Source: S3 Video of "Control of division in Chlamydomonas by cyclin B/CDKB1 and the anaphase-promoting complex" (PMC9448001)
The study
The authors use live single-cell time-lapse imaging of wild-type and temperature-sensitive mutant Chlamydomonas to follow cell cycle regulators and microtubule behaviour. These cells grow large, then divide several times in quick succession inside the mother cell wall (multiple fission).

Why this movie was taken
It is the wild-type reference at high time resolution, covering the first division of a multiple fission cycle. The cell expresses EB1-mNeonGreen (EB1-NG), which binds the growing plus ends of microtubules. From earlier work, interphase cells have one or two anterior EB1-NG spots at or near the ciliary basal bodies, and moving 'comets' along the cell cortex. One panel: EB1-NG signal in blue, the brightest pixels appearing white. A single focal plane near the middle of the cell was taken every 10 s, at 26°C according to the paper's table; the clock (min:s) runs from 00:00 to 37:40. The axis numbers appear to be plot coordinates; no scale bar is given.

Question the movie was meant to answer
How do the position, shape and brightness of the EB1-NG signal change over time during the first division, and how long does each arrangement last?

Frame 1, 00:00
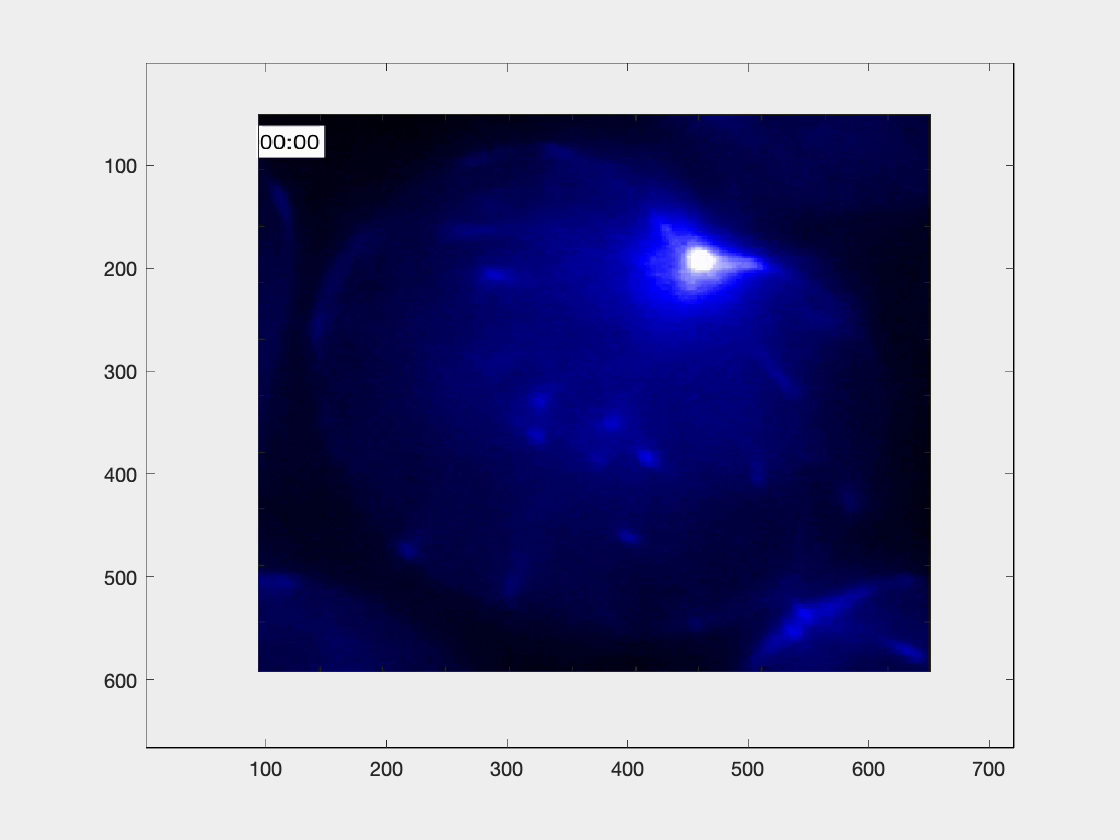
This large Chlamydomonas cell appears to be still in interphase, or only just leaving it, with microtubule growth concentrated at its anterior pole. EB1-NG binds the growing plus ends, so its brightness reports where microtubules are polymerising, not the whole lattice. In this alga, microtubules radiate from the paired basal bodies and their rootlets beneath the plasma membrane toward the posterior, around a cup-shaped chloroplast and a nucleus. At division that array gives way to a spindle, and afterwards to microtubules lining the cleavage furrow; the movie tests when each arrangement forms, where, and for how long.

Here one intense EB1-NG focus sits just inside the cell edge, which identifies the anterior. Tapering arms extend from it both ways along the cortex, probably many plus ends leaving the basal body region along rootlet or cortical microtubules. The two basal bodies are not resolved. Faint short streaks along the cell margin fit comets on cortical microtubules, while dim dots deeper in may be plus ends crossing the focal plane; one frame cannot show their movement. No bipolar spindle or furrow-like band is visible in this plane. Parts of neighbouring cells at the edges also carry EB1-NG signal.

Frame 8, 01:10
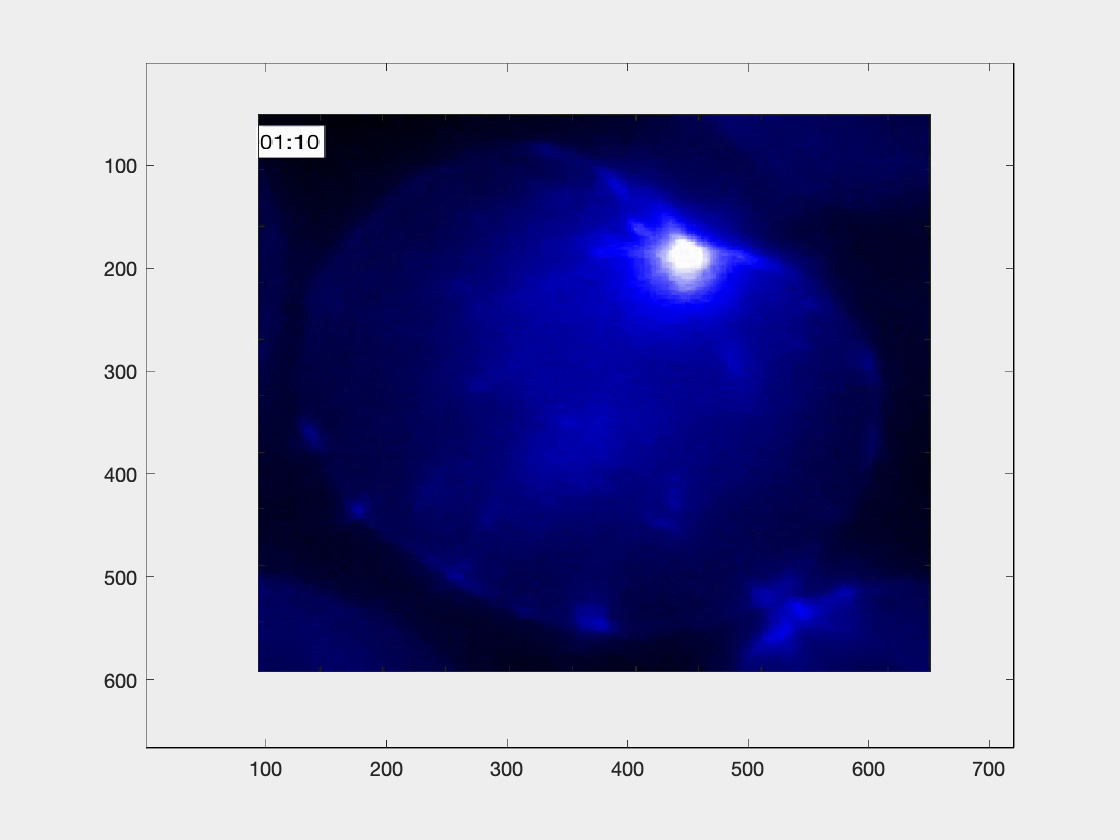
The cell stays in its interphase-like arrangement, with the anterior basal body region still the dominant site of EB1-NG and growing ends turning over quickly everywhere else. The focus keeps its place at the cortex, while its arms change length and direction every 10 s or so. That fits successive groups of plus ends growing out from a fixed organising site, rather than a stable bundle.

Short-lived spots now mark the posterior and lateral margins, so some microtubules are growing at the far side of the cell. The deeper dots seen at the start come and go between frames, which supports plus ends crossing this thin focal plane, although individual ends cannot be tracked reliably.

The focus has a broader intense core than at the start, from about 00:20 onward. This may be early recruitment of EB1-NG before mitosis, but a small focus shift could do the same. The faint central haze has no bipolar shape, so it is not evidence of a spindle.

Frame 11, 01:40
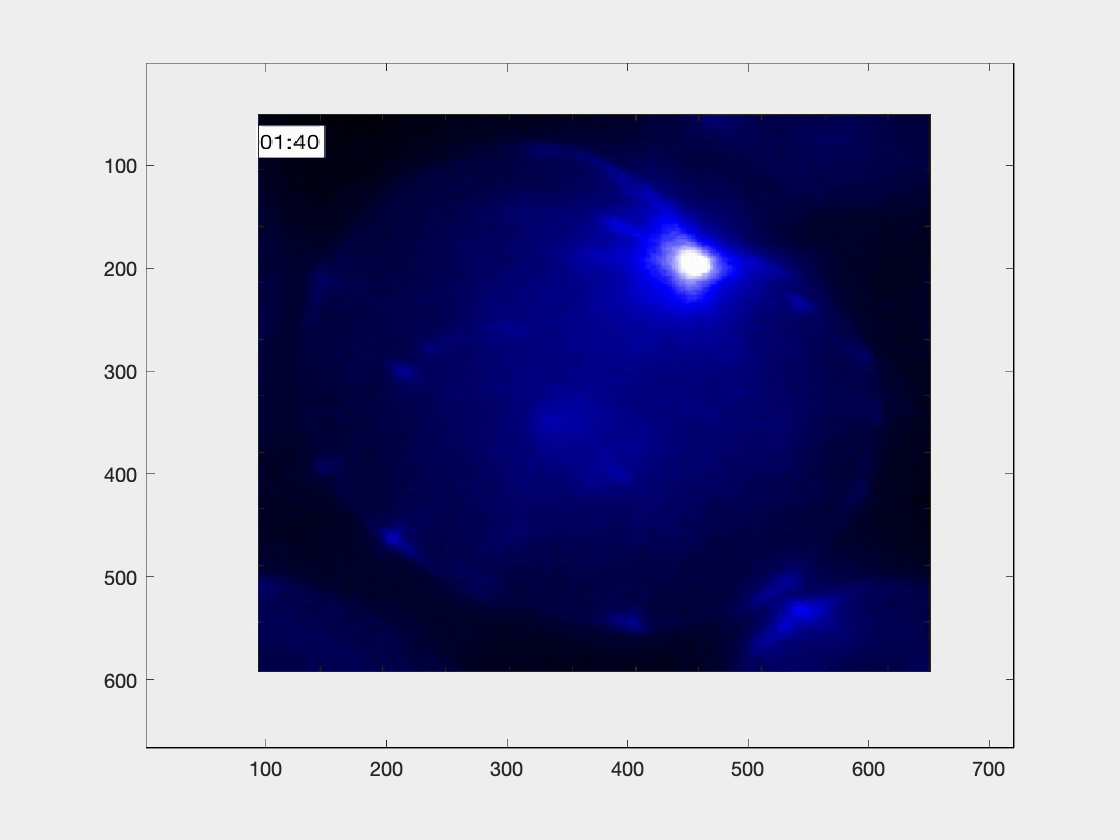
The cell remains in its interphase-like arrangement: the anterior basal body region still dominates microtubule growth, with scattered plus ends elsewhere and no sign of a spindle. The focus broadens at 01:20, then is more compact by 01:30 and 01:40. Neighbouring cells brighten and dim in the same frames, so an image-wide change in brightness or focus explains much of this flicker, and it weakens the earlier suggestion of steady EB1-NG recruitment before mitosis.

By 01:40 a separate spot lies along the cortex just beyond one arm of the focus. It could be a comet that has grown out of the basal body region, though its path cannot be followed at 10 s intervals. Near the posterior margin, spots recur in almost the same place, probably because plus ends repeatedly arrive or grow there.

A few dots in the cell middle, clearest at 01:20 and 01:30, have mostly faded by 01:40. Such brief, unaligned signals fit individual ends crossing the plane better than the start of a spindle.

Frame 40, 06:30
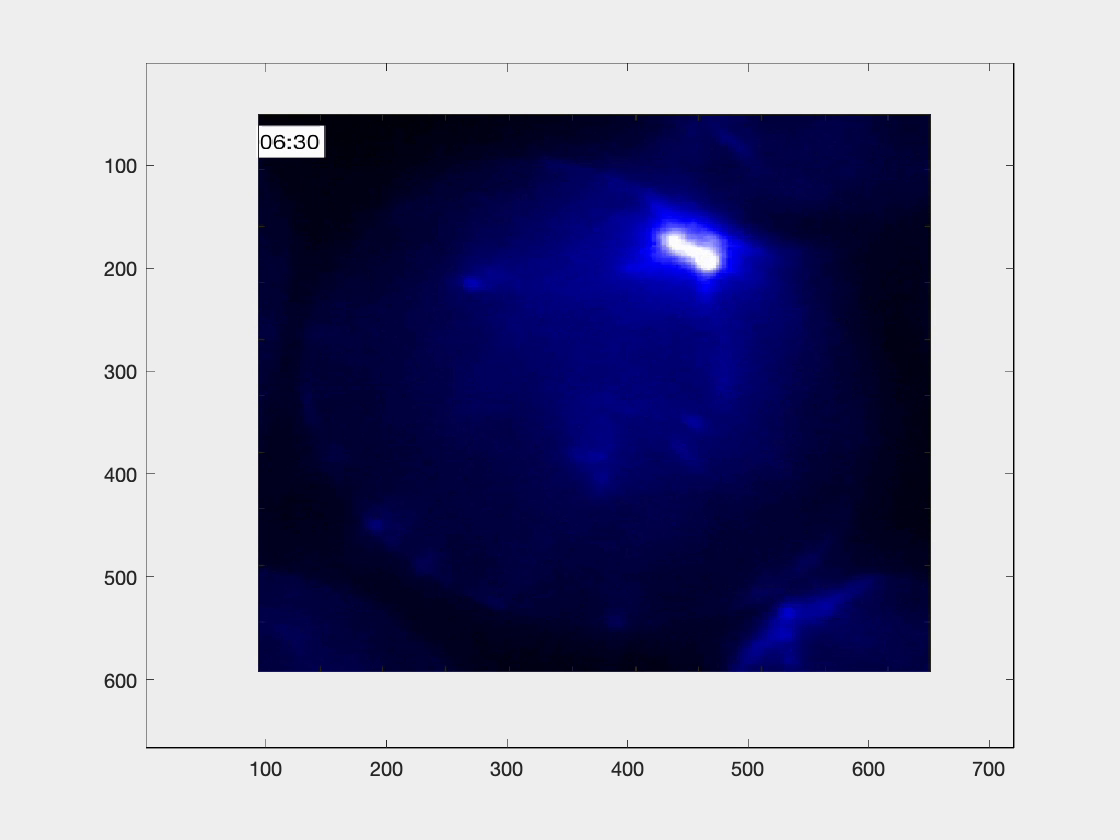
The cell now appears to be reorganising its anterior microtubule-organising region, probably on the way into mitosis. The EB1-NG focus first stretches into a wedge along one cortical arm (02:30 to 03:20) and broadens with several arms at 04:50. By 05:40 it is elongated parallel to the cell surface, and at 06:30 it is a short, bright bar with two lobes. The two lobes may be basal body pairs beginning to separate after duplication, each with its own cluster of growing ends, but the centrioles are unlabelled and this is a guess. The bar is short and still cortical, so it is not yet convincing as a spindle.

The arms and one flank of the cortex look dim at 06:30, but neighbouring cells are dimmer in that frame too, so this is not evidence that the interphase array is being dismantled. Posterior cortical spots and unaligned mid-cell dots remain, so growth elsewhere has not stopped. The broadening and elongation of the focus are more sustained than the earlier flicker, reviving the idea of a pre-mitotic change.

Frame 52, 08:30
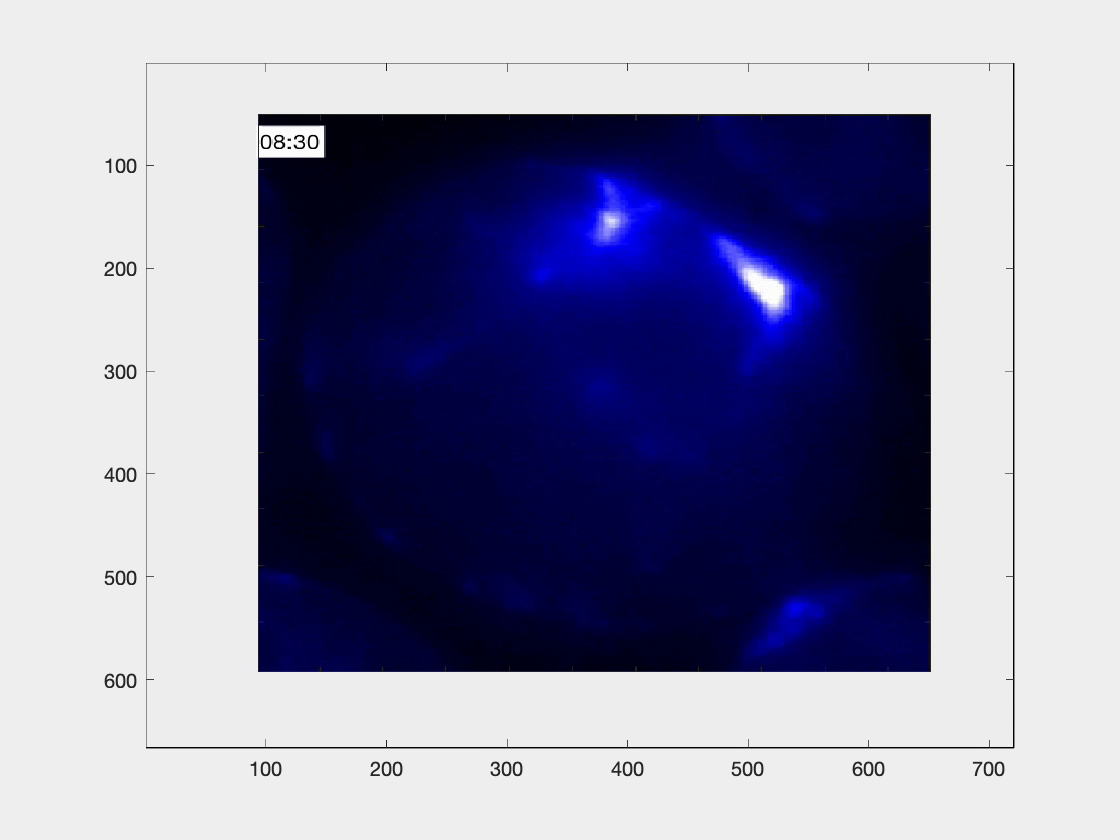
The cell has split its anterior microtubule-organising region in two, probably by separating duplicated basal body pairs that will mark opposite sides of the coming spindle. The bar stays compact until about 07:10, then stretches along the cortex, thins to a narrow bridge by 08:10 and is two distinct foci by 08:30. The foci move roughly equally to either side of the original site, to about a third of the cell's width apart. That favours one centre dividing over a new one forming. Pushing by overlapping microtubules in the bridge or cortical pulling could drive this; EB1-NG alone cannot tell.

Each focus carries its own arms, so both organise growth. One is dimmer, through fewer growing ends or a position partly out of focus.

Arms are seen again from 06:50 and cortical spots persist, so the interphase array is still growing while the centres part. Mid-cell dots remain transient, and no spindle joins the foci yet.

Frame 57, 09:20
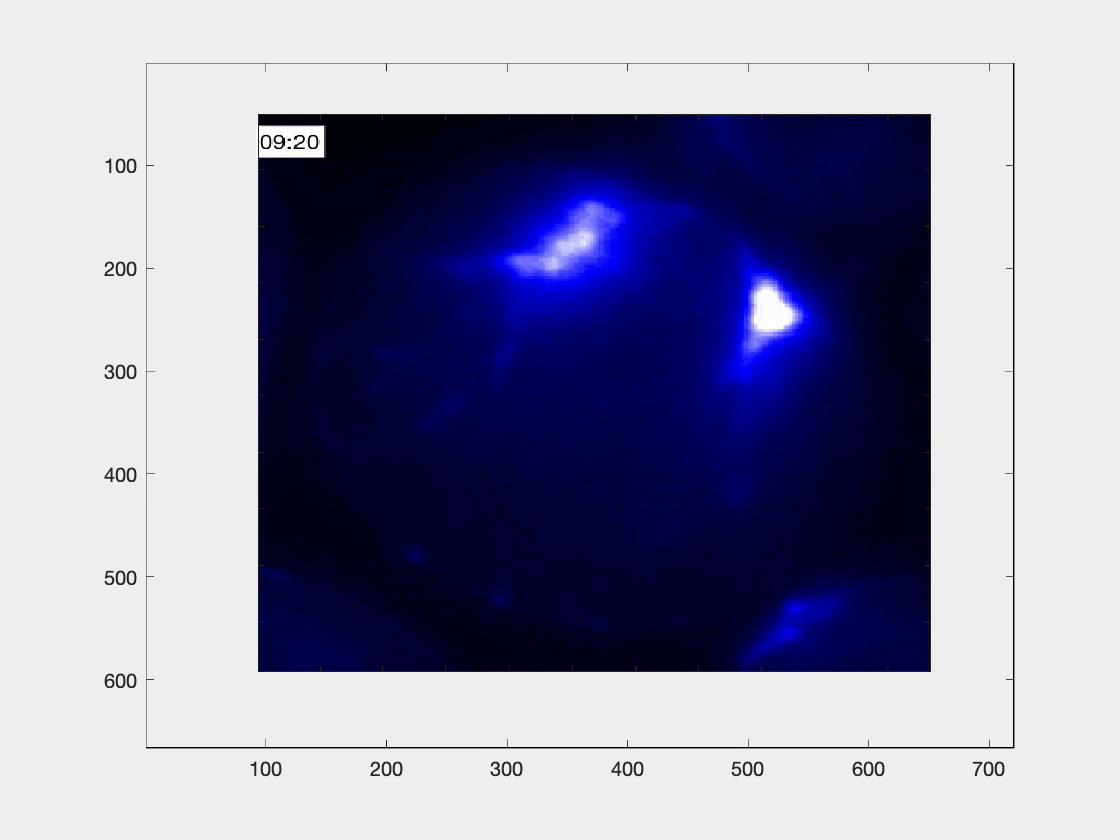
The two microtubule-organising centres are growing into strong, separate asters, probably poles-to-be for the coming spindle. Their separation widens only slightly, to just under 40% of the cell width, so the rapid parting has slowed. The formerly dimmer centre gains most: from 08:50 it spreads into an elongated, brighter patch slanting inward from the cortex. Its partner stays compact and becomes a broader wedge. More growing ends at both sites, perhaps from the increased nucleation typical of mitotic entry, would explain this, although focus could contribute to the first centre's recovery.

Both centres send plus ends into the cell body. Below the compact one, a faint spot lies progressively deeper from 08:40 to 09:00, as a posterior-moving comet would; fine streaks fan from the other toward the flank. A thin cortical link reappears at 08:40, then fades, so few growing ends now lie directly between the centres. A darker zone beneath them may be the nucleus, but it is unlabelled. Scattered posterior cortical spots remain, and no spindle is visible.

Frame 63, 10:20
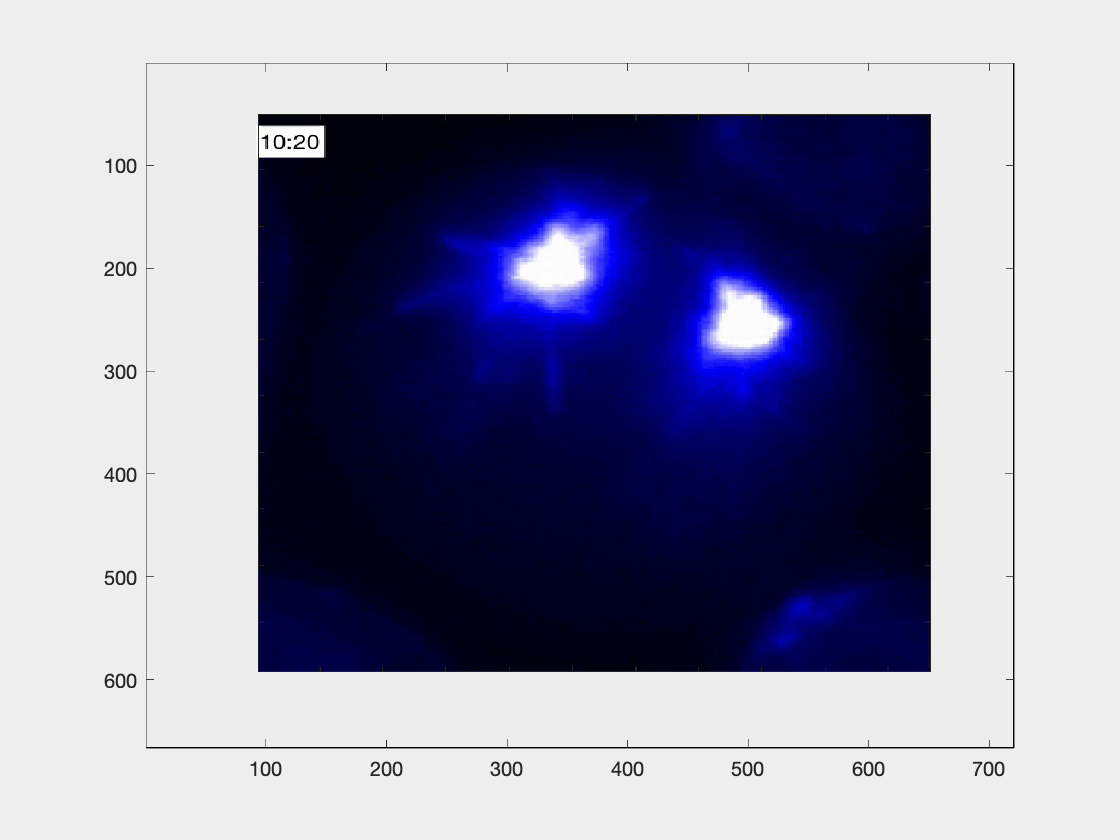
The cell is converting its two microtubule-organising centres into mitotic-style asters, concentrating growing ends at the prospective spindle poles while EB1-NG at the cortex falls away. EB1-NG strengthens at both. The formerly elongated, dimmer centre gains most, rounding into a compact, bright core by 10:20 and nearly matching its partner. Short rays surround it, and its partner sends fans of plus ends mainly into the cell body. The rays change from frame to frame, as expected of rapidly turning-over microtubules, and in other cells mitotic kinases promote such nucleation and shorter microtubules.

The posterior cortical spots fade after 09:20 and are essentially absent from about 09:40, which fits dismantling of the interphase array. Neighbouring cells dim much less, which argues against a general loss of focus or bleaching. The diffuse signal in the posterior cytoplasm also falls, by roughly 40% since 08:30, so the asters may be drawing EB1-NG out of a limited pool; some cortical ends could still grow with too little EB1-NG to see.

Separation has stopped: the centres sit slightly closer together and a little deeper from the cortex, perhaps drawn toward the nucleus. Growing ends do not yet bridge them, so no spindle is evident.

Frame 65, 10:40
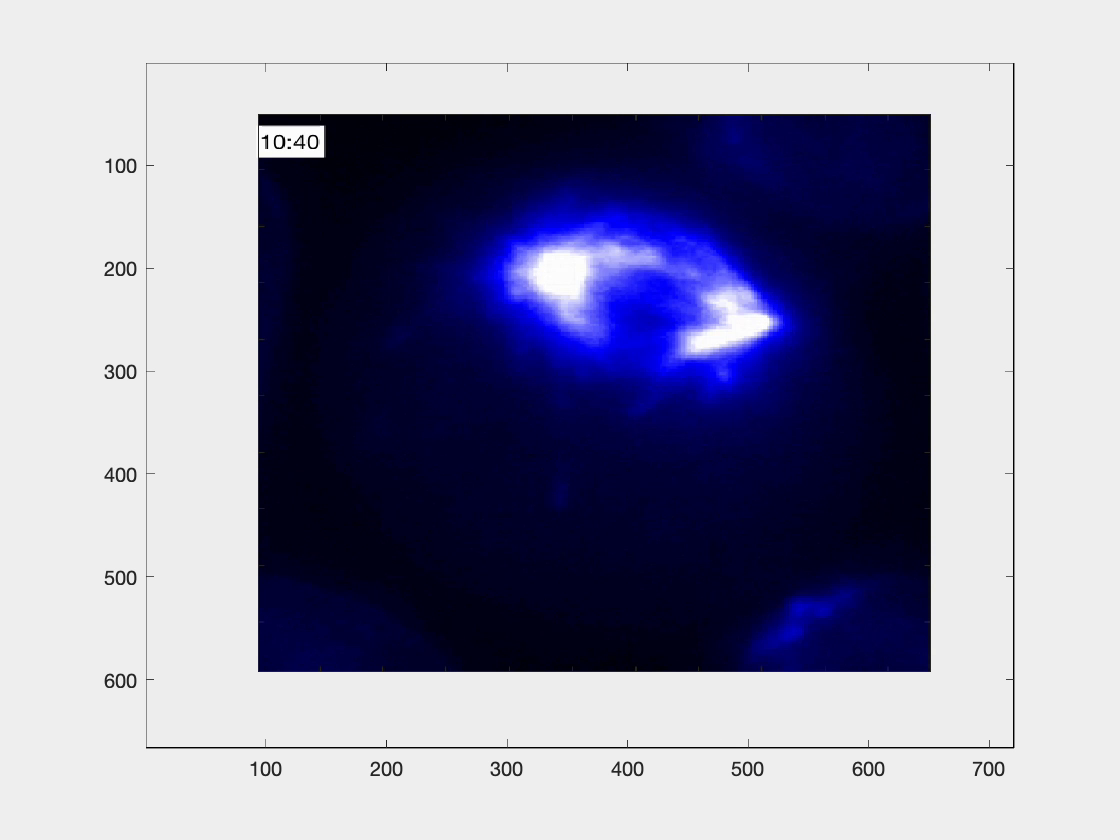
The cell begins assembling its spindle, switching within about 20 s from two separate asters to a bipolar array whose microtubules grow toward each other. At 10:30 one pole sends a broad sheaf of EB1-NG along the anterior side, joined to its partner by a thin bridge. By 10:40 a bright arc connects the poles there, while shorter arms converge on the posterior side. The poles barely move, so redirected or newly favoured growth, rather than pole movement, closes the gap.

The arms enclose a dimmer centre, which may be the nucleus or its chromosomes, both unlabelled. In Chlamydomonas the nuclear envelope stays largely intact, with openings at the poles. These microtubules could be curving over it or entering through those openings; one plane cannot tell. The abruptness suggests a switch such as that opening, but this is a guess.

Outward astral rays fade, as if growth were shifting inward, though a faint comet-like streak appears progressively farther posterior.

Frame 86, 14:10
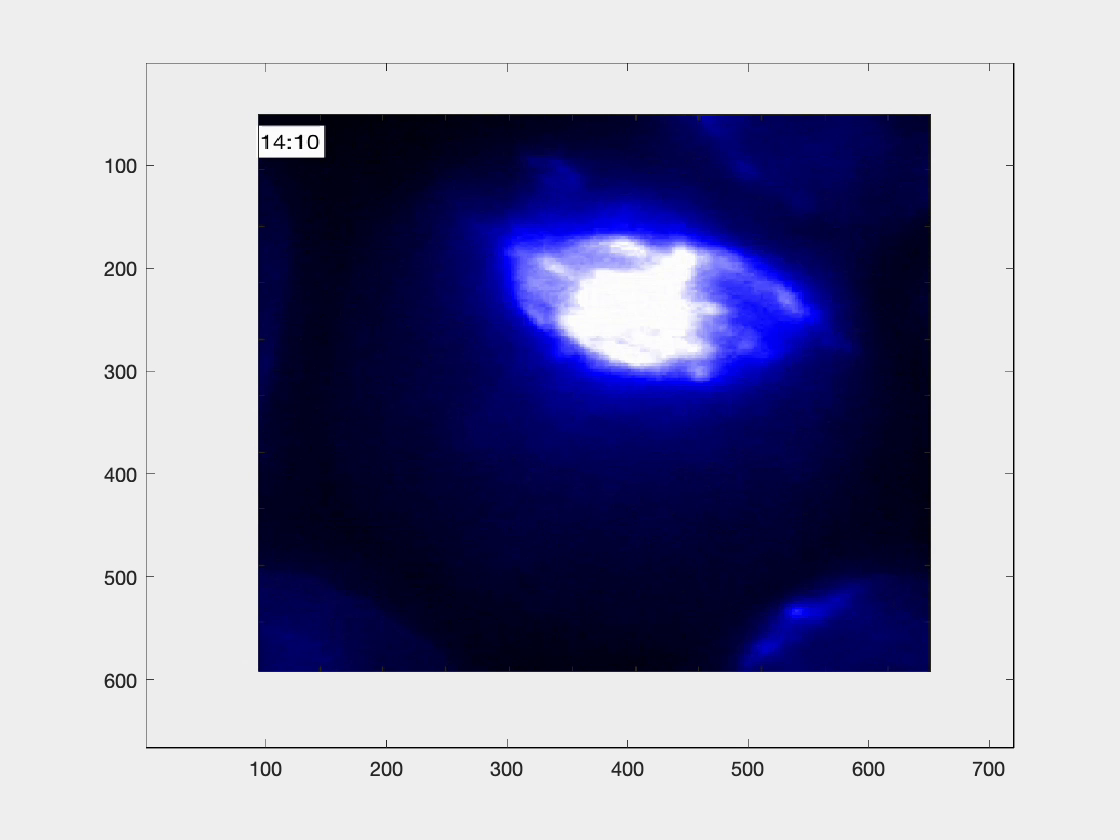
The cell completes a compact bipolar spindle, holds it for about two and a half minutes, then probably enters anaphase by 14:10. By 11:20 EB1-NG fills the dim centre seen at 10:40. This favours microtubules entering the nuclear region over merely curving around it, though one plane cannot exclude growth just above or below.

From 11:20 to 13:40 spindle length and position barely change while bright patches keep shifting inside it. Plus ends are turning over within a steady-length structure, as expected in metaphase, while chromosomes (unlabelled) would be attaching and aligning. Outward growth is nearly absent, so polymerisation is concentrated in the spindle.

Between 13:40 and 14:10 the array lengthens modestly, its polar regions dim, and EB1-NG concentrates in a broad central block, with thin arcs still reaching one pole. Plus ends gathering in a midzone as poles move apart would produce this, but chromosome separation is not visible. Faint signal returns near the anterior cortex, perhaps renewed astral growth.

